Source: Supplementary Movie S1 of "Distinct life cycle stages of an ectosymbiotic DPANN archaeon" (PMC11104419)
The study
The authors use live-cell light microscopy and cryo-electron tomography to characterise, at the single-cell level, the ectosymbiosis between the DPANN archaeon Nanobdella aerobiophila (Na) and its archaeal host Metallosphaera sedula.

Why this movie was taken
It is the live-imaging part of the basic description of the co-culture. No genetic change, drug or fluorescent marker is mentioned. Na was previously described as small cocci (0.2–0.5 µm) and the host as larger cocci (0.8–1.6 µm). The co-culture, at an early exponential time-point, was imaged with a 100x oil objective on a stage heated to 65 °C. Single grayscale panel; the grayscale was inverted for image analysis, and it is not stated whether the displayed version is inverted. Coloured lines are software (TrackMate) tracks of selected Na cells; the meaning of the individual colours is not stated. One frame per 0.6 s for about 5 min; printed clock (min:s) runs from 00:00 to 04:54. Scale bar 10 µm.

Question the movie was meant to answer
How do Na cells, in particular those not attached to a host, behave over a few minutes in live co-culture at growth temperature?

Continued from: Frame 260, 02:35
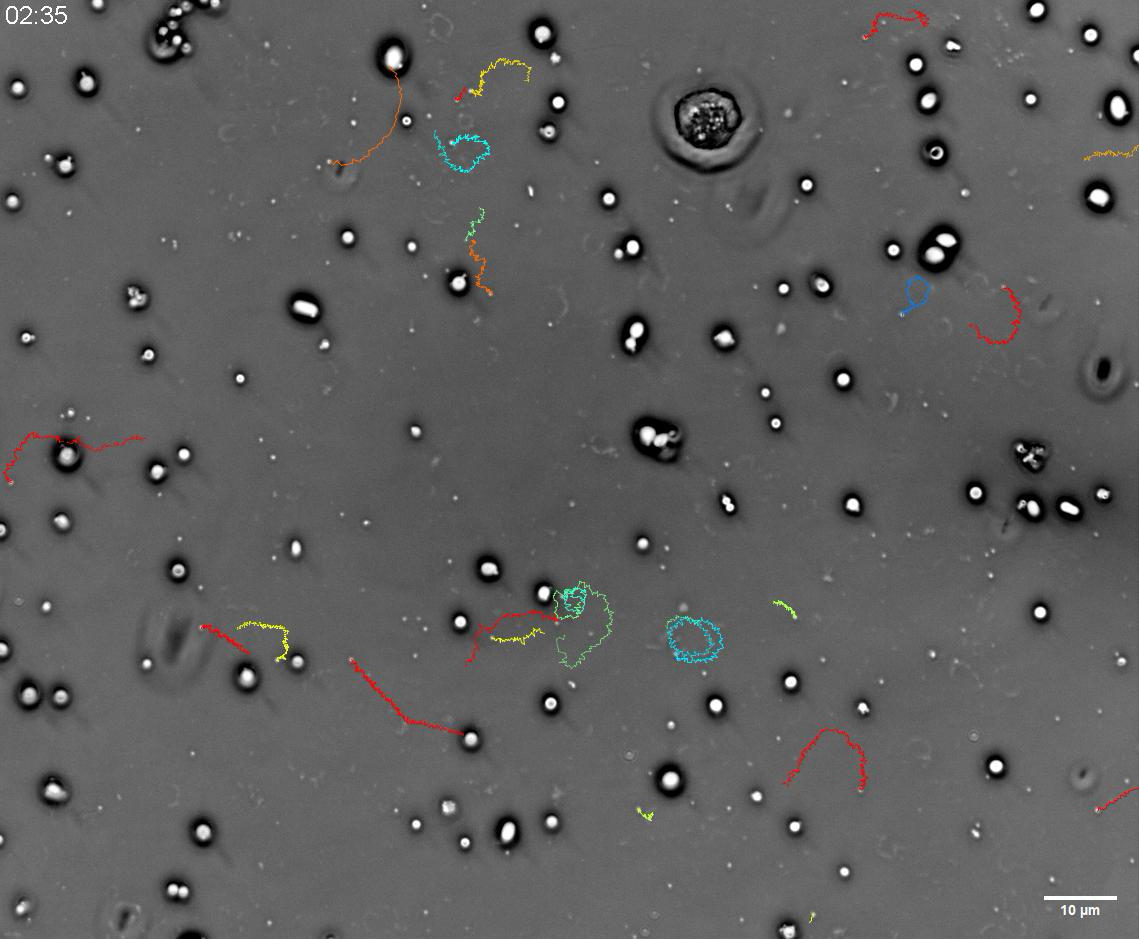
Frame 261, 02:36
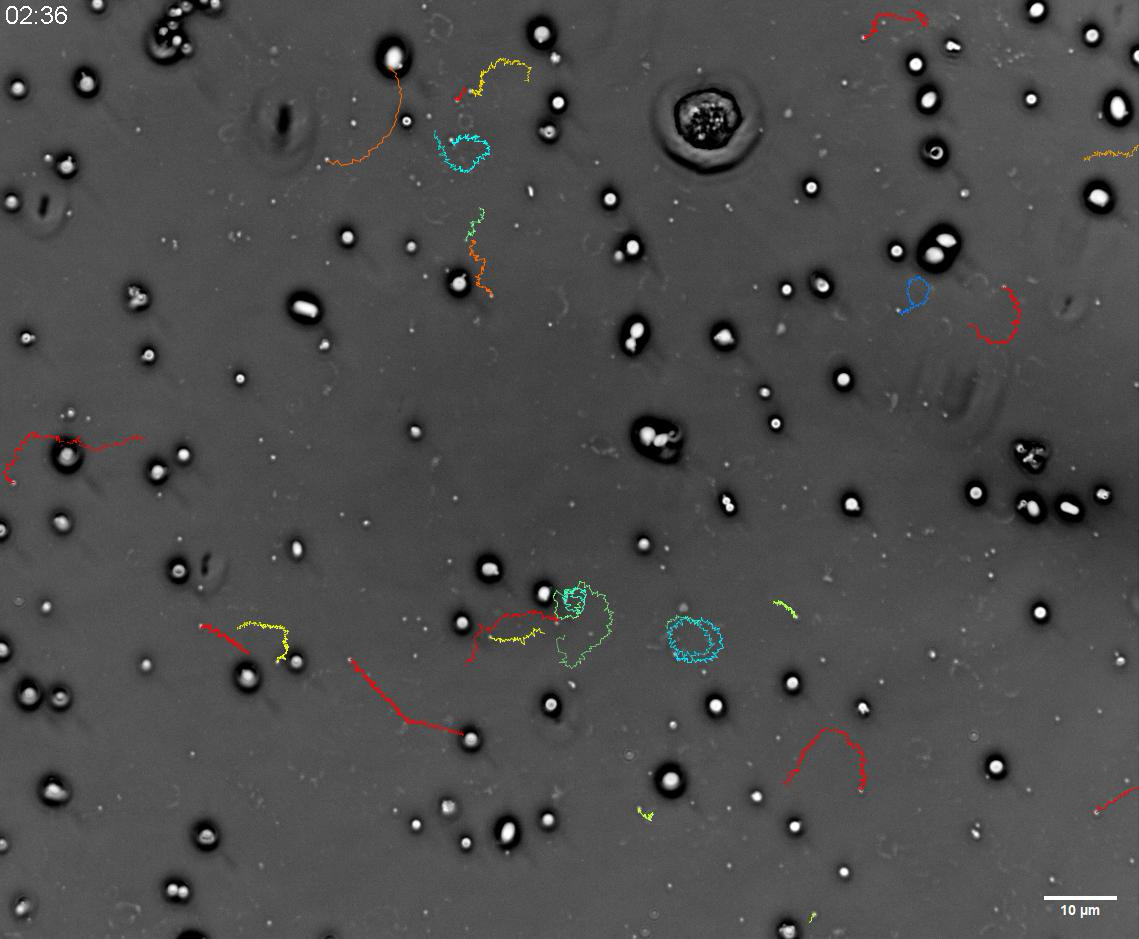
Little changes in about a second, and no Na cell visibly attaches to or leaves a host. The fast Na cell advances only about 0.5 µm along its existing heading, in line with its recent speed, while the other tracked cells shift by no more than their usual jitter. Over so short a time, crawling can't be told apart from wobble; only the accumulated paths show net travel.

The useful contrast is with the suspended cells. Several out-of-focus, host-sized bodies vanish and others appear elsewhere within this same second, including one near the fast Na cell's starting host, yet nearby Na cells are not swept along. Hosts at the glass shift by less than about 1 µm. This again fits Na cells held close to the surface, probably by contacts that restrain diffusion while allowing slow progress, though the frames cannot show those contacts or what drives the cells.

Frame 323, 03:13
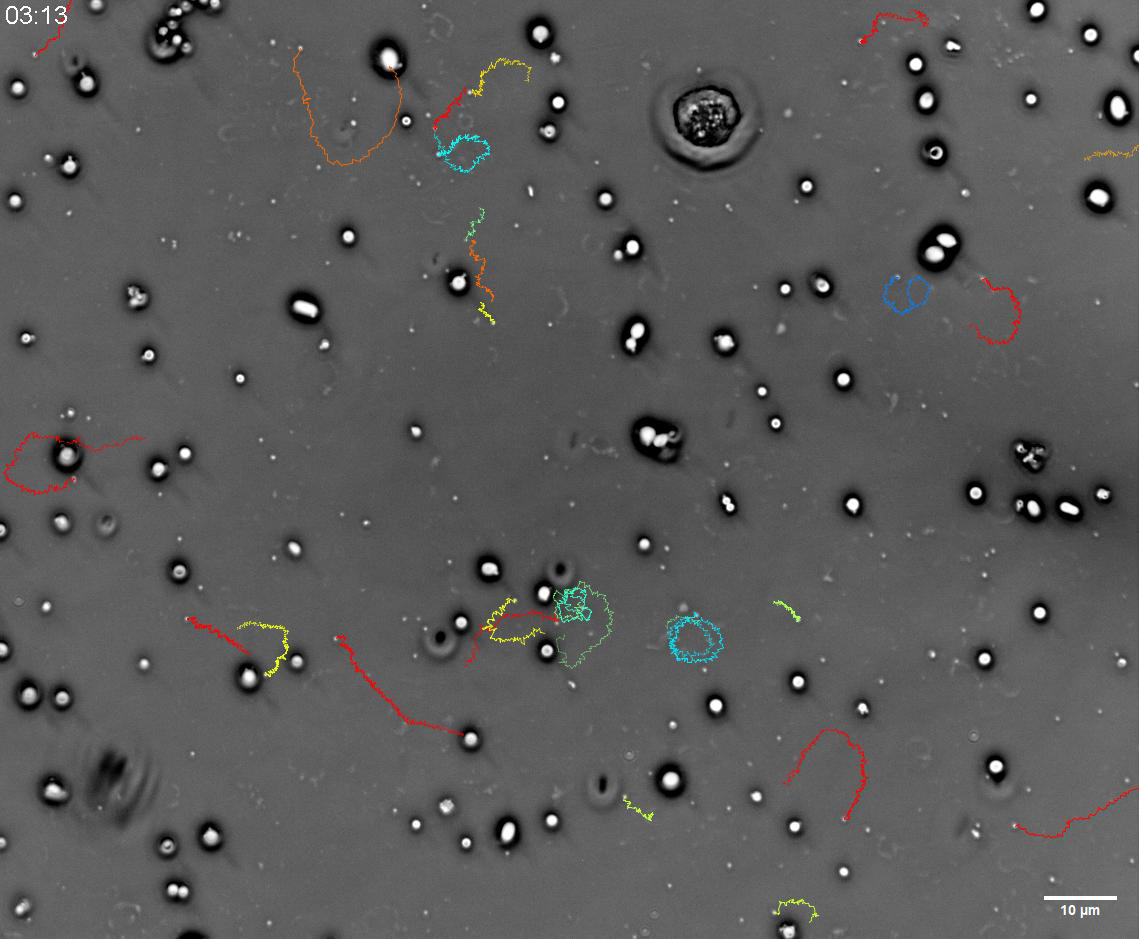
Free Na cells can come back to hosts they have passed, so leaving is not final. The symbiont that moved along the large coccus around 01:03–01:13 and went off the far side curves round beneath it, covering about 9 µm in 37 s, and is now back near its lower edge. Local attraction could explain this, but other Na cells also curl in open space, so curved crawling alone could bring a cell back. Binding is not shown.

Another Na cell that was beside a small host leaves toward a neighbouring host, about 2 µm further along. The cell near the paired host starts a second loop next to its first.

The fast Na cell completes a broad U-turn but slows from about 0.6 to 0.4 µm/s, so speed varies within a single cell, probably through changing propulsion or surface drag.

One host appears to hop about 6 µm between 03:00 and 03:07, though replacement by another host is possible. Hosts, too, can bring new encounters.

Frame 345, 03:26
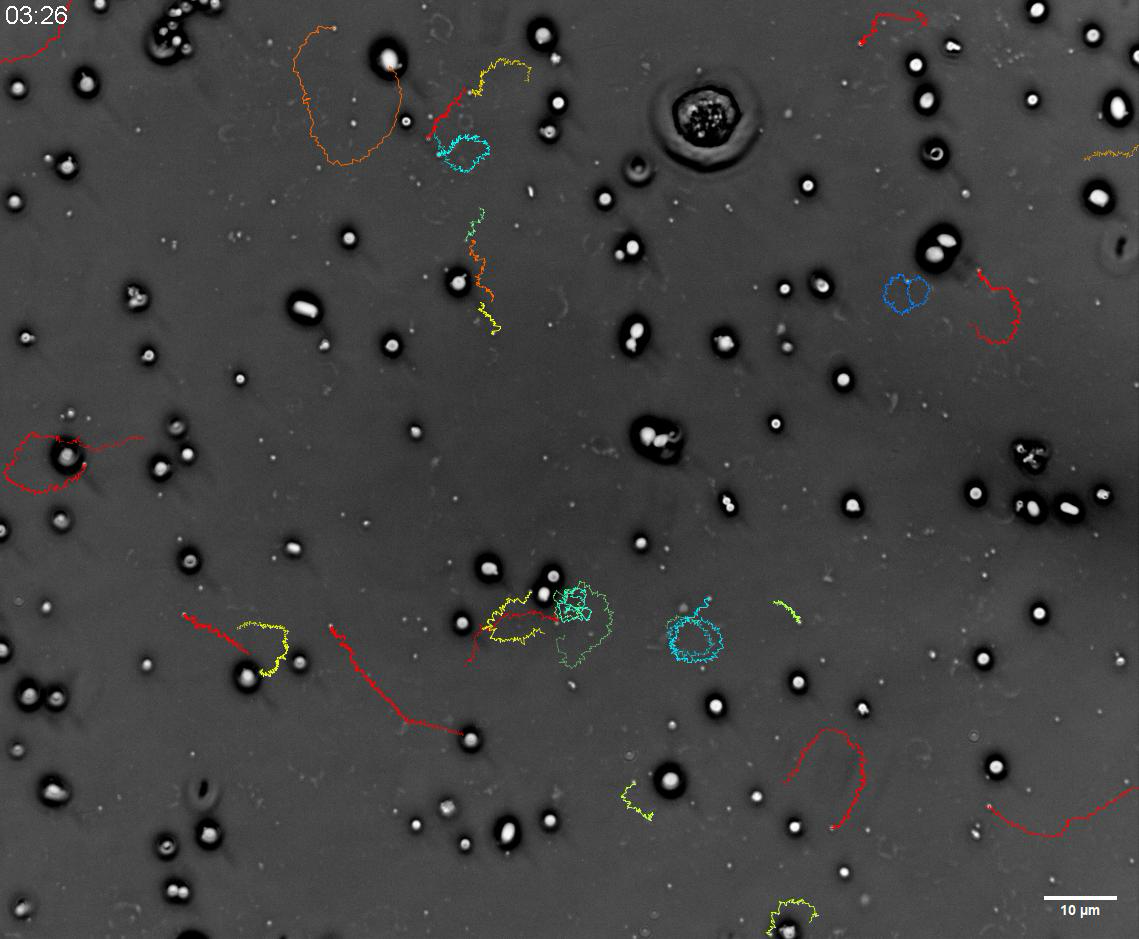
A long-circling Na cell now breaks out of its orbit. After repeated laps it heads outward about 2-3 µm beyond the loop, so the asymmetry I called steady must be changeable; a dominant anchor or filament letting go would explain this, though neither is visible. The cell near the paired host, by contrast, has almost closed its second small loop.

The fast Na cell holds about 0.4-0.5 µm/s and keeps bending the same way, now turning back toward the host it left, still about 8 µm off. Wide, curved crawling can thus bring a cell back toward a host without any need to sense it.

The symbiont that returned to the large host moves another 2-2.5 µm along its edge, staying beside it for the whole 13 s. Two other Na cells also come up to host edges, but binding is not established.

Hosts settle from suspension too: two come into focus by about 03:17-03:19 and stay, creating new possible encounters.

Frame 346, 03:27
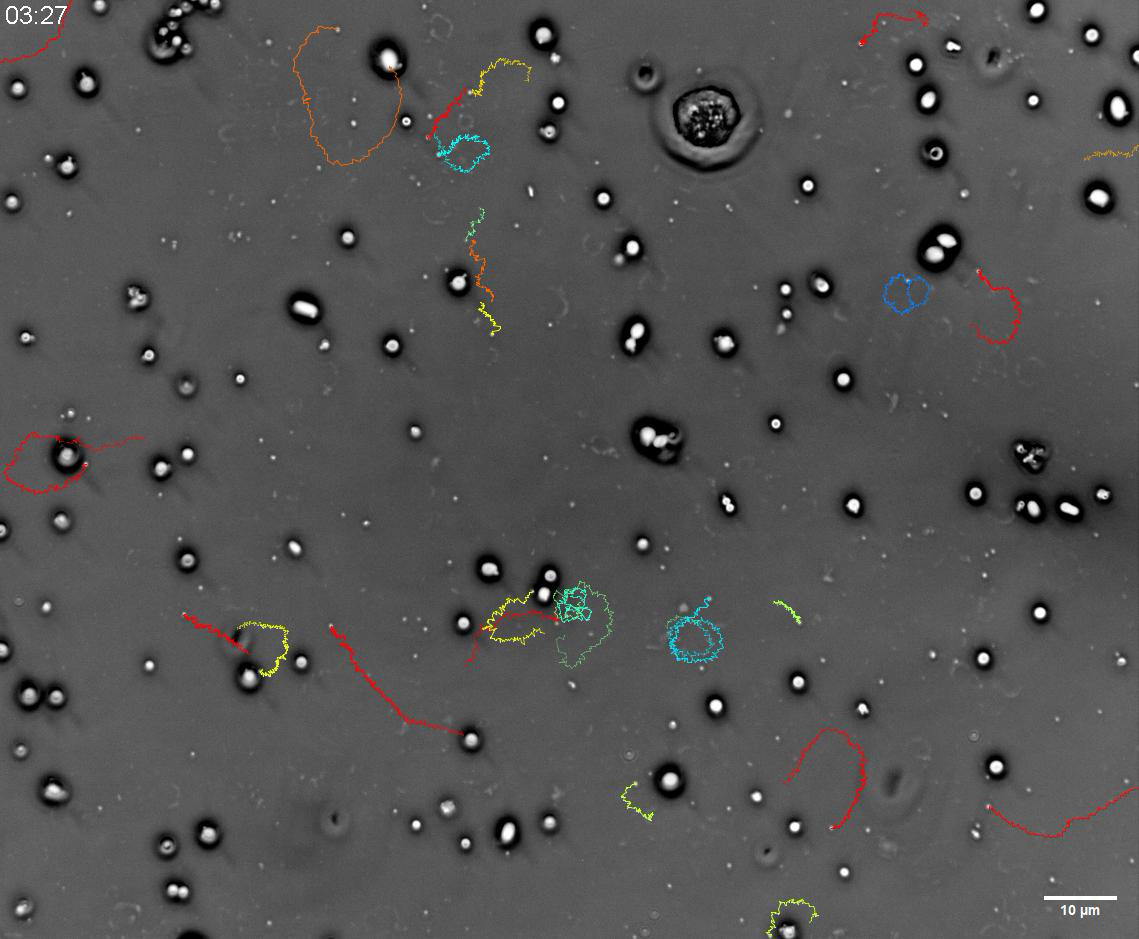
Na cells make no new attachment or departure in this second, and their tracks gain almost nothing beyond jitter. The exception is the fast Na cell, which advances about 0.5 µm along its existing curve, in keeping with its recent speed. The Na cell that returned to the large host is still at its edge, but one more second adds little evidence for binding.

The hosts are the mobile partner on this timescale. A defocused host appears over ground that two Na cells near a small host have already crossed; neither cell is under it now, so it does not test how firmly they are held. A slightly defocused host beside a neighbouring pair is gone, and a blurred one lies about 6 µm away. Elsewhere a small cell seems to shift about 4 µm toward a neighbour. A suspended 1 µm coccus should diffuse only 1–2 µm in this time, so these are more likely different cells passing through focus, or hosts carried by flow or swimming.

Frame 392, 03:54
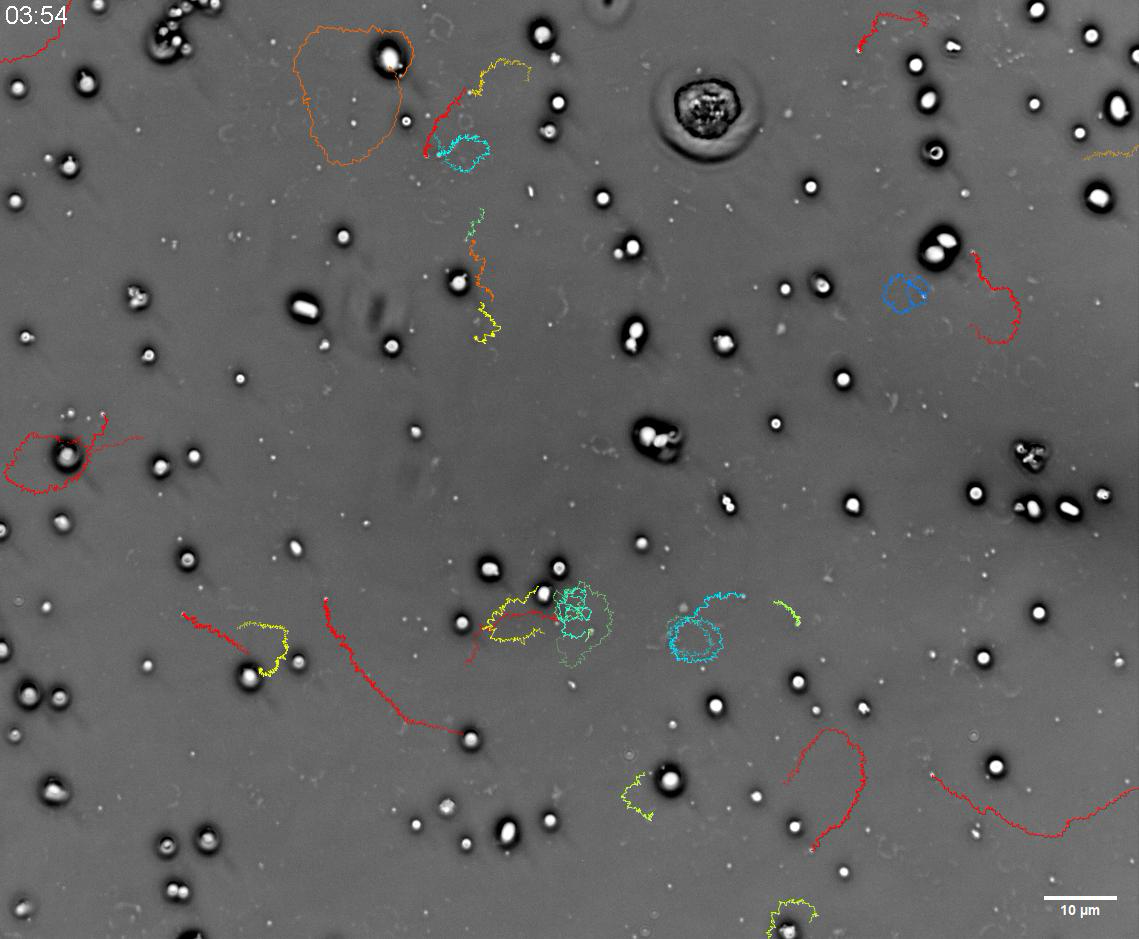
Free Na cells can return to a host they left, and can also leave one they have returned to. The fast Na cell covers another 12–14 µm at about 0.5 µm/s and closes its wide loop at the large host it came off. Because it kept bending the same way throughout, steady curved crawling could explain the return without sensing; whether it binds is open.

The symbiont that had come back to its large host stays at the edge until about 03:36, then moves steadily off, ending about 7 µm from the host's centre. Even this longer stay was therefore not stable attachment.

Two other visitors end differently. The Na cells that had come up to two other hosts, one large and one small, reach their rims and by about 03:32 can no longer be told from the host outline; neither is seen to leave. They may have settled on the surface or left the focal plane, so these are candidate captures only.

The former circler runs another 4–5 µm outward, showing that its escape is sustained. One Na cell passes between hosts at about 0.3 µm/s, while another creeps toward the paired host. Suspended hosts come and go without carrying these crawlers along.

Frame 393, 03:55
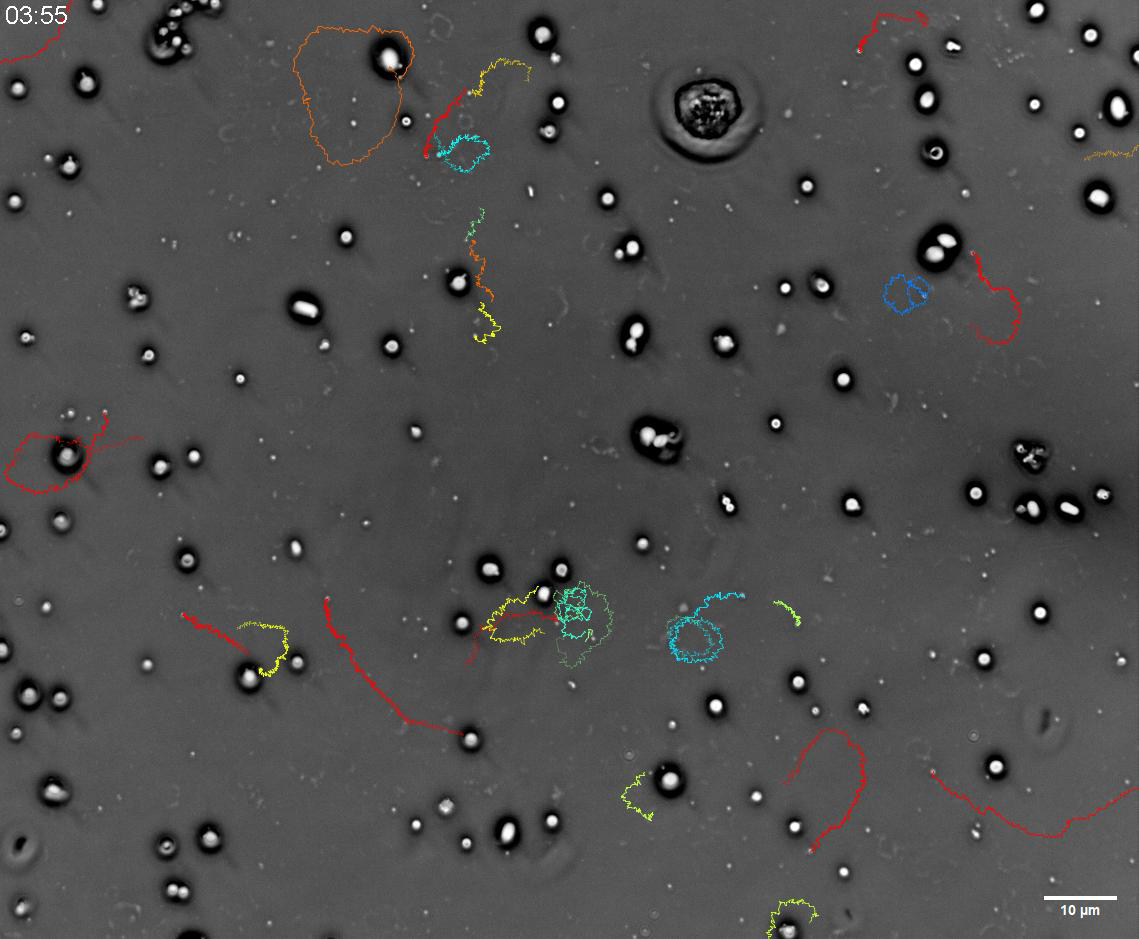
Within this second no Na cell visibly attaches to or leaves a host, and the tracked crawlers add nothing beyond their usual jitter. The fast Na cell that had looped back to its large host shows no clear advance. At its recent speed it should have gained about 0.5 µm, so it may be pausing there, but the host's bright body and halo could hide so small a step, or its track may have ended. One second cannot show binding.

The suspended cells again supply the contrast. Two blurred bodies in the middle of the culture disappear while others appear elsewhere, yet the Na cells near them are not carried along. A few in-focus hosts shift by only about 0.3–0.6 µm, as loosely tethered cells would. This repeats the earlier pattern of Na cells held near the glass beneath freely diffusing bodies, without revealing what holds or drives them.

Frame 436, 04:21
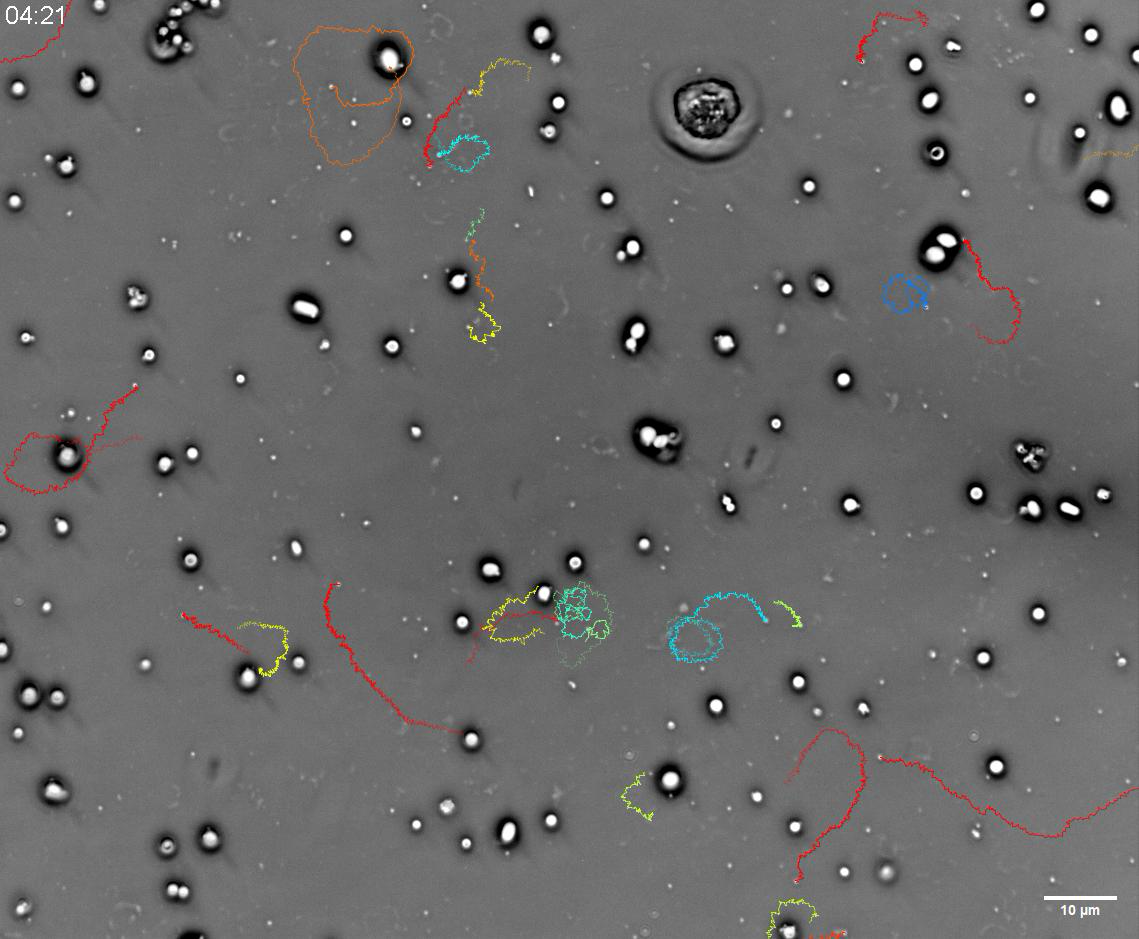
The fast Na cell leaves the large host again, so its return was another visit, not capture. It heads back into its old loop and curls tighter in the same sense, covering about 12–14 µm. An average near 0.5 µm/s leaves little room for the pause I suggested at 03:55. Repeated same-sense turning fits a persistent asymmetry in its propulsion or surface contact, with no need to sense the host.

The symbiont that left the other large host keeps going, to about 13 µm from its centre at roughly 0.2 µm/s. The former circler adds 5 µm and bends sharply away from its outward heading, so escape from a loop need not mean straight travel. The Na cell between hosts crawls another 7–8 µm.

The cell creeping toward the paired host covers its last 2 µm and now touches the edge; earlier contacts were often brief, so binding remains open. One host near the tight circler shifts about 2 µm, again as if loosely tethered.

